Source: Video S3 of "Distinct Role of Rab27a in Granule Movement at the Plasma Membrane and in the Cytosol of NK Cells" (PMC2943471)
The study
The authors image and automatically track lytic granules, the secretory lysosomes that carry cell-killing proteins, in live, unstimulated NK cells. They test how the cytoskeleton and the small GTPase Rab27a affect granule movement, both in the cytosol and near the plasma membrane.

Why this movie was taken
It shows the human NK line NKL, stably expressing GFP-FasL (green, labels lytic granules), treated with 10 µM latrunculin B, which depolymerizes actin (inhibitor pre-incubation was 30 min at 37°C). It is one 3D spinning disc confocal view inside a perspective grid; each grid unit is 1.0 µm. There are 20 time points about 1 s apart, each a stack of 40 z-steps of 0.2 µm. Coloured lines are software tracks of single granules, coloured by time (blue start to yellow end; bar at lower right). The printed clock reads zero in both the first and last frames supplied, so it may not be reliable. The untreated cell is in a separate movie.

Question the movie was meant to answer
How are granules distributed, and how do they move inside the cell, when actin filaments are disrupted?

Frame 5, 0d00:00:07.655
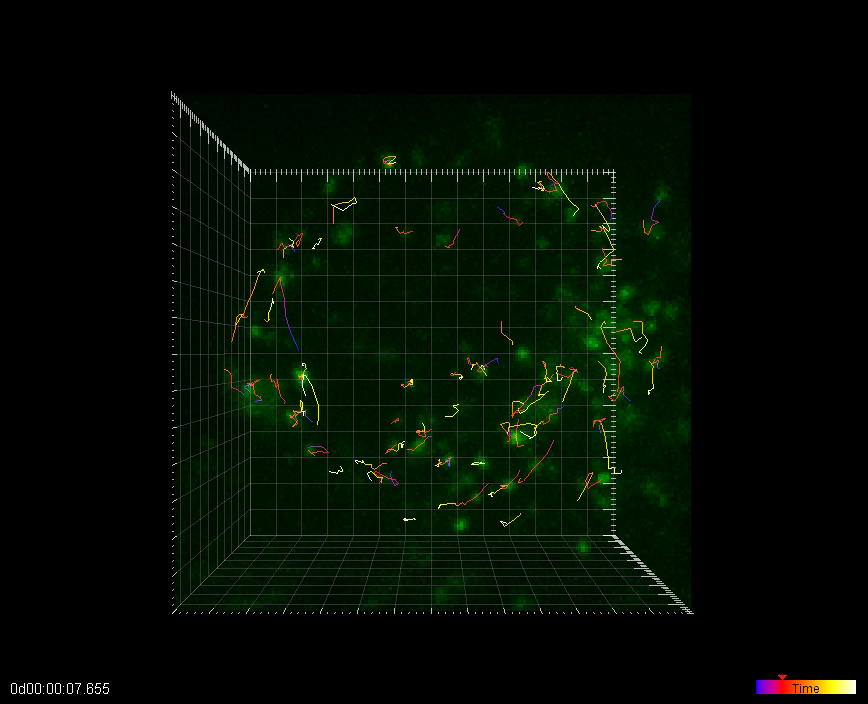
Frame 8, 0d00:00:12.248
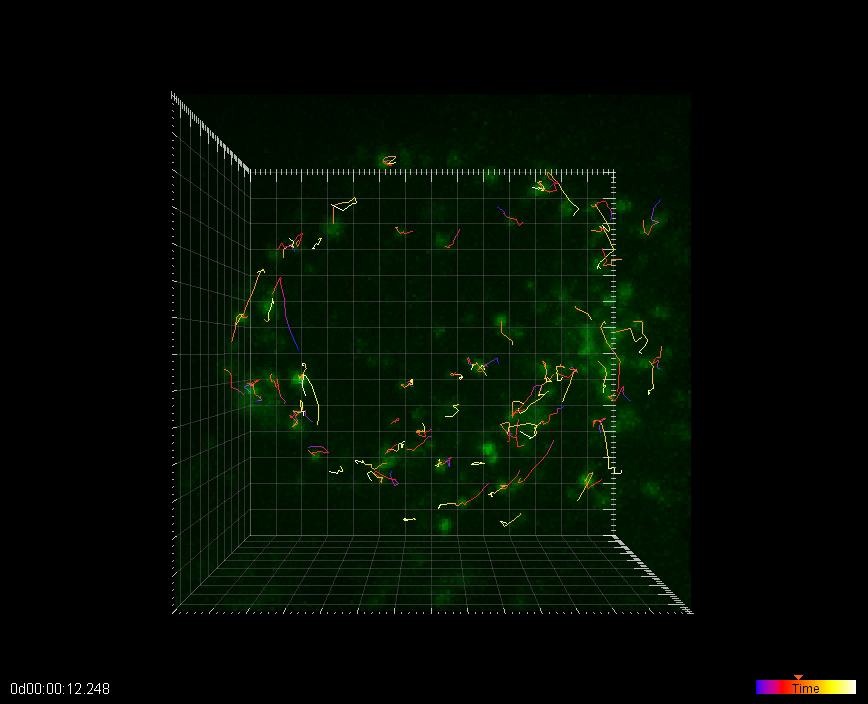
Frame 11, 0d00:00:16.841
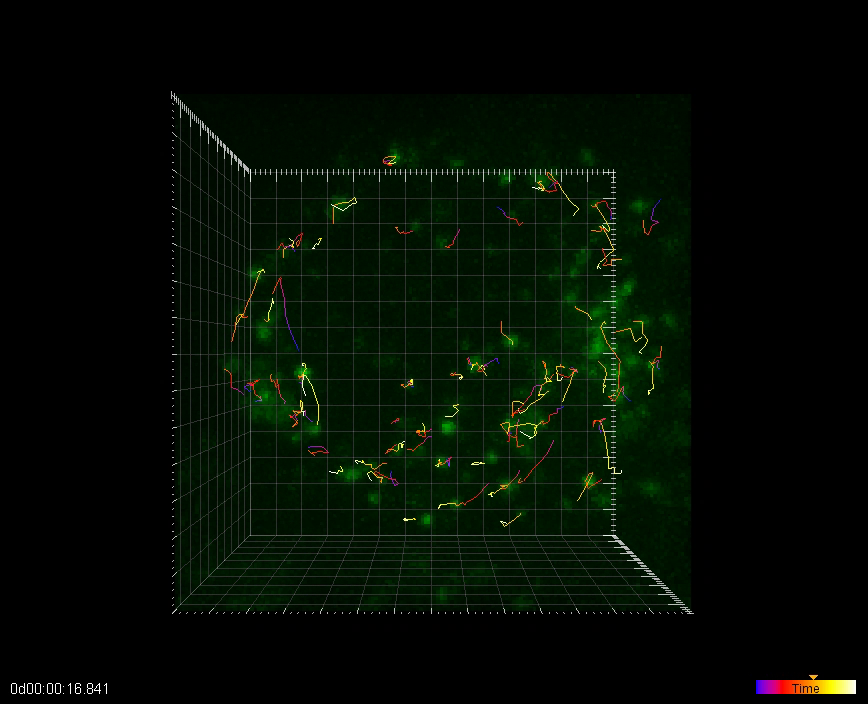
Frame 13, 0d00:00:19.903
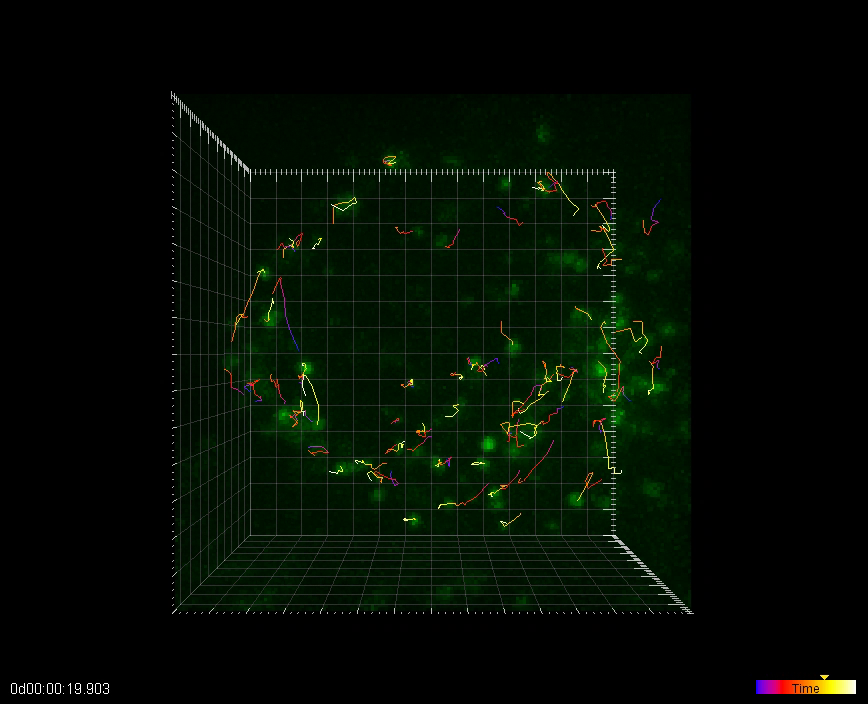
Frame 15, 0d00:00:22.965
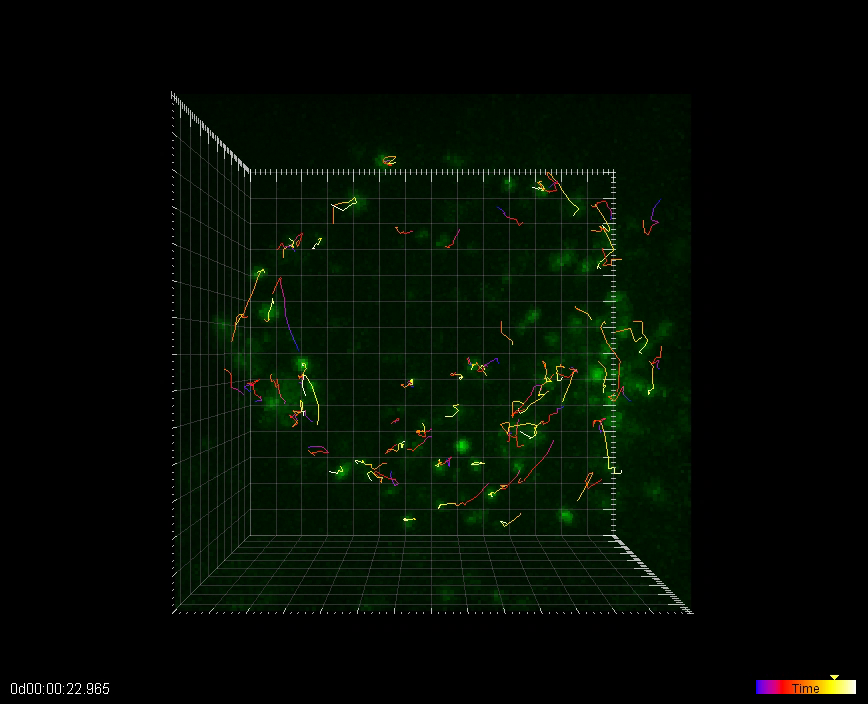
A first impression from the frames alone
The drawn tracks cover the slow phases of two conspicuous mobile granules but not their fast runs. Seen: a track follows the brightest granule's slow early drift and ends about where its fast run begins (about frames 7-8). No drawn line follows the run, the return or the later slowing. The granule over the probable nucleus has a drawn line that matches only its slow return (about frames 8-13), not the bursts before or after. Inference: the tracker loses granules when a step approaches the spacing between granules, so track statistics would under-report motor runs. If actin loss lengthened or sped up runs, this bias would hide it, and similar track averages with and without drug would not prove that actin has no effect.

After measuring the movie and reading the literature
Granule-tracking software often misses sudden fast runs
In this killer-cell movie the drawn software tracks cover about 42% of small granule steps but only 6 of 64 large ones (some of which may be mislinked), and a similar deficit in untreated and Rab27a-depleted cells suggests an ordinary tracking limit, not a drug effect.

What cannot be tested comes first: the raw stacks and track file are unavailable, so the cause of the gaps is inferred, and an imitation of the published linking rule explained only part of them.

Lytic granules in NK cells pause and then run along microtubules. The first reader saw that the software lines follow two conspicuous granules while slow but not while running. Tracking both confirms this for the runs. The brightest granule drifts for seven frames, then makes three steps of about 0.7-1.1 µm; none is drawn. The granule over the probable nucleus makes four fast steps, none drawn; its line covers only slow frames 8-13. The claim fails for the brightest granule's slow tail, also undrawn. It also fails as a general rule, because a left-flank run at about 0.5-0.8 µm per time point is drawn.

Over this cell, lines cover 185 of 440 small steps, 4 of 26 at 0.4-0.6 µm and 2 of 38 longer. About half of the longest links may be accidental. The untreated cell gives 312/684, 7/45 and 9/61; the Rab27a-depleted cell 224/419, 4/20 and 4/22, with longest bins barely above accident. I find no latrunculin-specific difference (2/38 vs 9/61, p = 0.20), but with one cell each. Nocodazole offers no real long steps; its 495/686 slow coverage only shows that the method sees drawn tracks.

Methods give an autoregressive linker with a 0.5 µm limit and a six-step minimum. Re-linking my spots under that rule broke the brightest granule exactly at its run in 6 of 6 settings. But it kept the slow tail in 5 of 6, reproduced the second granule's line in 0 of 6, and never linked the left-flank run from frame 1. So the distance gate is a likely cause of the broken runs (about 65%); the length rule is not supported as the cause of the missing tail. Granule spacing (33 px) may contribute.

Whether this bias hides an actin effect is untested. The paper already reports slightly longer tracks and fewer immobile granules with latrunculin, with the directed fraction near control. Published track averages for DMSO and nocodazole lie nearly all below 0.3 µm/s, while these runs reach 0.5-0.75 µm/s over single intervals; the two measures are not directly comparable.

The phenomenon is known: PMC3167862 says its tracker lost most fast endosome movements at 10 frames per second. What remains is a modest count in three cells of this paper. Relinking the raw stacks with a wider gate would settle it.

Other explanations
(1) Density-driven ambiguity, the first reader's mechanism: contributing in about 30%. Median neighbour spacing 33 px is close to the 27-29 px run steps, but the gate alone broke these steps.
(2) A display, quality or region filter removed tracks: about 20% for the undrawn slow tail, about 10% for the runs. For: 255 of 440 slow steps undrawn; the length rule fails on the tail. Against: a whole-track filter does not end lines at a speed change.
(3) Identity swaps: about 10% for the frame 7-10 run, about 30% for the 11-12 return. For: 19 of 38 longest links expected by accident. Against: local brightness rank 1-2 in 19 of 19 frames, three near-equal, near-collinear steps.
(4) Loss in depth: about 5%; both stay bright in projection, but z is not visible.
(5) Latrunculin-specific deficit: about 5%. LatB versus untreated coverage: 4/26 vs 7/45, p = 1; 2/38 vs 9/61, p = 0.20; LatB vs KD 2/38 vs 4/22, p = 0.18. One cell each, so a modest difference is not excluded.
Percentages overlap because causes can combine.

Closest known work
Nearest: PMC3167862 (opened), early endosomes. It states that PolyParticleTracker "failed to detect most fast movements when endosomes were imaged at 10 frames s-1". Same: organelle runs lost by automated tracking at slow sampling. Differs: organelle, tracker, 2D, method note.
PMC5809147 Spot-On (opened): bias toward slow molecules from motion blur, defocus and tracking errors, and sensitivity to minimum trajectory length. Same: fast movers undercounted. Differs: diffusing molecules, other causes.
PMC2943471 (source, opened): gives the settings, not the consequence.
PMC3172219, PMC5995607 (search openings only): NK granules and cortical actin, different question.
Left as new: only a count of the deficit in this paper's own movies (three cells) and the note that clocks differ between conditions.

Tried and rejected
Rejected: the 6-step minimum as the reason for the bright granule's undrawn slow tail (kept in 5 of 6 re-linking settings). Rejected: a simple speed cutoff (one fast run is drawn). The first coverage tests used a null of frames 9 apart that gave more long links than the real data; replaced by displaced residual spots. First colour decoding by brightness was unreliable; replaced by chromaticity. Re-linking kept 34-49 tracks depending on setting and is not a copy of Imaris. A LatB-specific deficit was tested and not found. Most searches returned irrelevant papers, so absence in print is weakly tested.

